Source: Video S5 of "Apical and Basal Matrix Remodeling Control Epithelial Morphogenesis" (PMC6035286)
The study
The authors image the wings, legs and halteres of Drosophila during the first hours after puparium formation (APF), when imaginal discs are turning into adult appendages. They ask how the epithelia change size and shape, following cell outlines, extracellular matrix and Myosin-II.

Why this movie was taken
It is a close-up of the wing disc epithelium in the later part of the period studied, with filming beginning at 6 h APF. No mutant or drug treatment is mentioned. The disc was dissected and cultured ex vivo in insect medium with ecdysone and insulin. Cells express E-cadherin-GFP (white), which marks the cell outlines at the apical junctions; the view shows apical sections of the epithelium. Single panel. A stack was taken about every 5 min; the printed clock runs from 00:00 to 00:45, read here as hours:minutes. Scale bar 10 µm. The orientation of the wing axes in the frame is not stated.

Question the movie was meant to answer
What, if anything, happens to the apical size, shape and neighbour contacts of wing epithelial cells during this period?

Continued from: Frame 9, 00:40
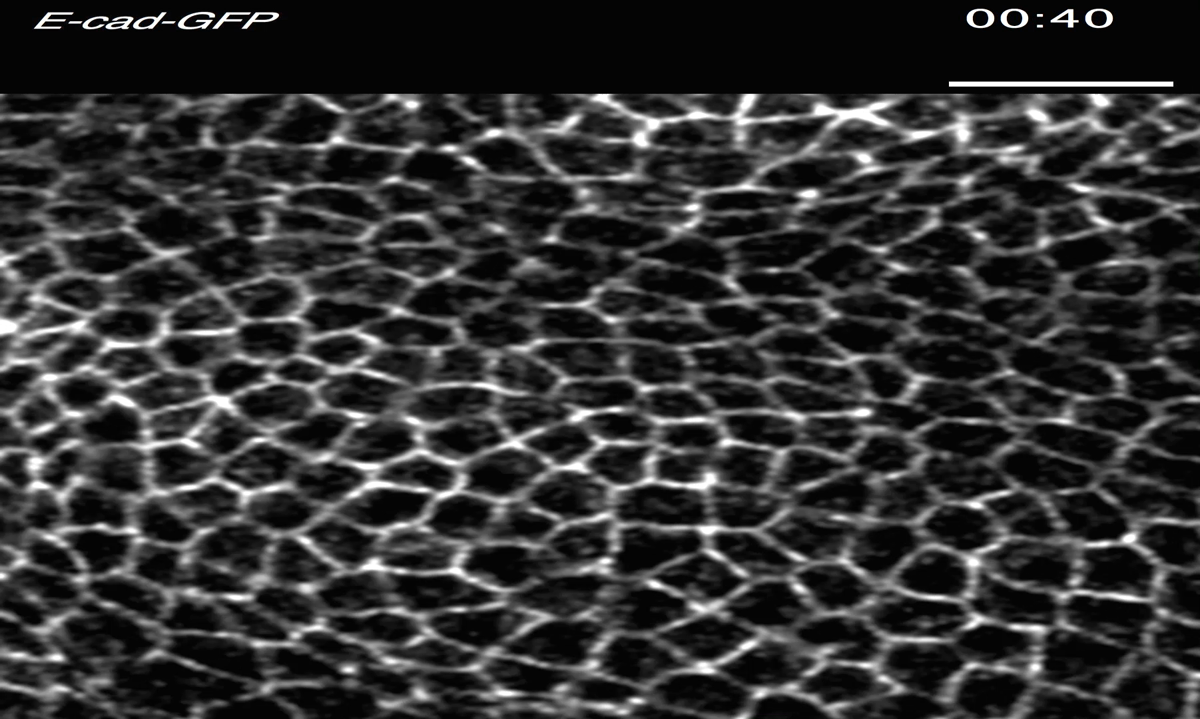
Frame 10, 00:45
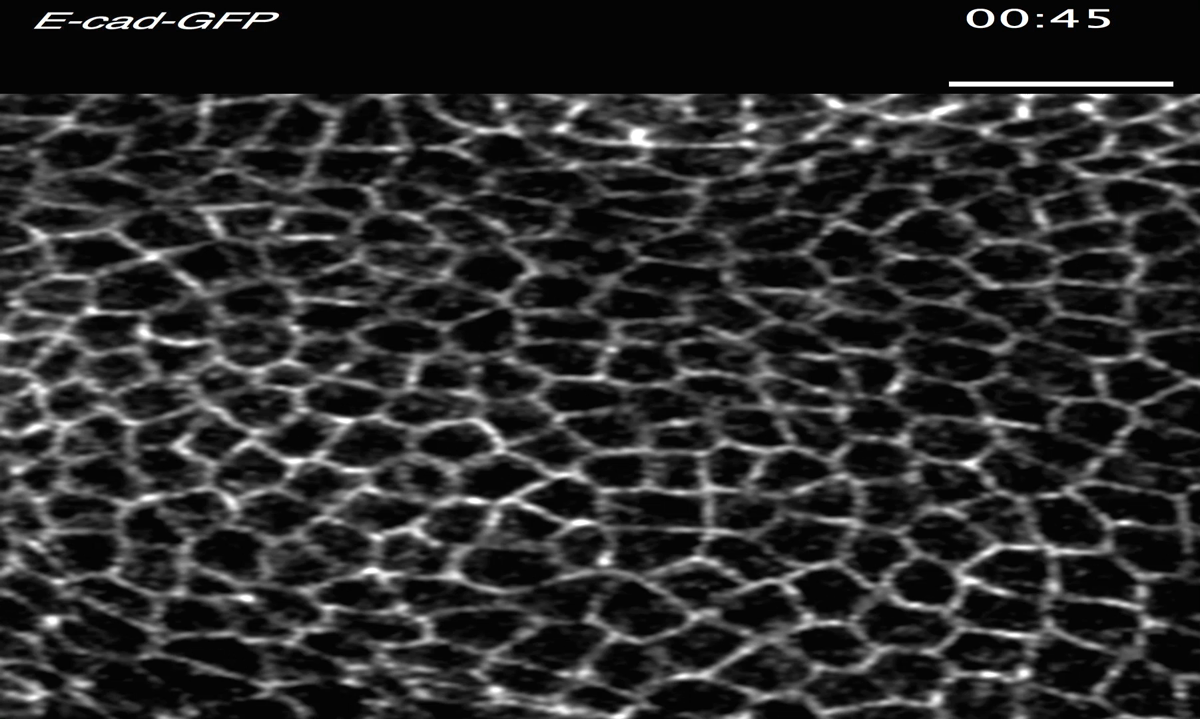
The wing cells add only about 1 to 2% in area in these last five minutes, so expansion may be slowing, though one small step cannot settle that. A group around a small wedge-shaped apex moves about 1 µm toward the crowded end of the band, and cells elsewhere move less. On the flank where outlines were crowded and oblique, several apices appear as clearer polygons together, mostly because they are cut more squarely.

Over the whole 45 minutes, apical area has grown by about 30% in the cells that can be followed throughout. Nearly all of the gain came after the first 10 to 15 minutes, most rapidly around 00:20 to 00:35. Tissue in view stretched about 13% along the band and 12% across it, so the expansion is nearly isotropic. Cells of the band gained about 40%, and those on the flanks roughly 15% or less, so the initial size difference has largely disappeared. Part of the most crowded patch has meanwhile drifted out of view. Among cells followed throughout, contacts present at the start are still present now, so growth in apical size, not neighbour exchange, drives this enlargement. Flattening of columnar cells is the likely cause, but it would need side views to test.

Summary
The wing disc epithelium is a polarised sheet whose cells are joined by E-cadherin belts linked to actomyosin, so neighbouring cells deform together. At 00:00 a band of small, strongly outlined cells, most crowded at one end, lies between larger-celled flanks. During the first 10 minutes the sheet mainly drifts and turns slightly, and apical area stays constant. From about 00:10 to 00:15 onward the cells spread, fastest around 00:20 to 00:35, when they gain roughly 4 to 7% in area every five minutes. By 00:45 followed cells are about 30% larger and fewer cells fit in the view. The band gains about 40% and the flanks roughly 15% or less, so the two become similar in size. Part of the most crowded patch drifts out of view, but the gain is also present in individual cells followed from start to end. Outlines fade and return in groups, which suggests that belts move through the section.

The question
Apical size increases clearly. The enlargement is nearly isotropic, about 13% along the band and 12% across it, which makes one-way tilt an unlikely sole cause, although some flattening of a curved sheet may contribute. Apices do not elongate together in one direction. Absolute elongation and area remain approximate because the image is widened about twofold; if that is corrected, the typical apex grows from roughly 8 to 11 µm². Neighbour contacts are conserved: among cells followed for all 45 minutes, no starting contact is convincingly lost. The four-cell meeting noted at 00:10 keeps the same four cells throughout, and none of the near-four-way vertices becomes a T1 that can be followed to completion. Cells that could not be followed, especially on blurred flanks, may hide occasional exchanges. The tissue therefore expands at this stage mainly by widening its cells. Shortening of columnar cells is the likely source of the extra apical area, but cell height is not visible. Other work shows that proteolytic remodelling of apical and basal matrix is needed for wing elongation and flattening (PMC7063672); matrix is not labelled here.

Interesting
First, expansion is greatest where cells begin smallest. Relief of an apical constraint, such as lower Myosin-II tension or loss of apical matrix, could release the constricted band most, whereas uniform flattening would enlarge all cells by the same fraction. Confidence in the pattern is moderate to high, and in its cause low. Myosin-II and matrix imaging with side views of band and flank cells would test it. E-cadherin outlines also dim, by about a quarter in the band and on the larger-celled flank, but much of this falls in one step at 00:25 and cell interiors dim too, so imaging or bleaching must be excluded before calling it dilution along longer junctions.

Second, near the middle, a patch of cells meets at almost right angles, with aligned edges. Tracking shows that it is the same patch from about 00:15 to 00:45, with the same neighbours while its cells enlarge. Such packing could reflect directional tension or stalled exchanges that stay locked as the cells widen. Confidence is moderate for persistence and low for cause. Myosin-II imaging and laser cuts of aligned junctions would test this.

Third, no clear mitotic rounding followed by division, and no traceable extrusion, appears in these frames. This fits the temporary G2 arrest reported for wings at 4–6 h APF, when mitoses persist at the anterior margin (PMC5155522). Area grows as fewer cells occupy the view, so it needs no new cells. Confidence is moderate, given the small field and short movie. FUCCI and histone reporters in longer movies would test it.

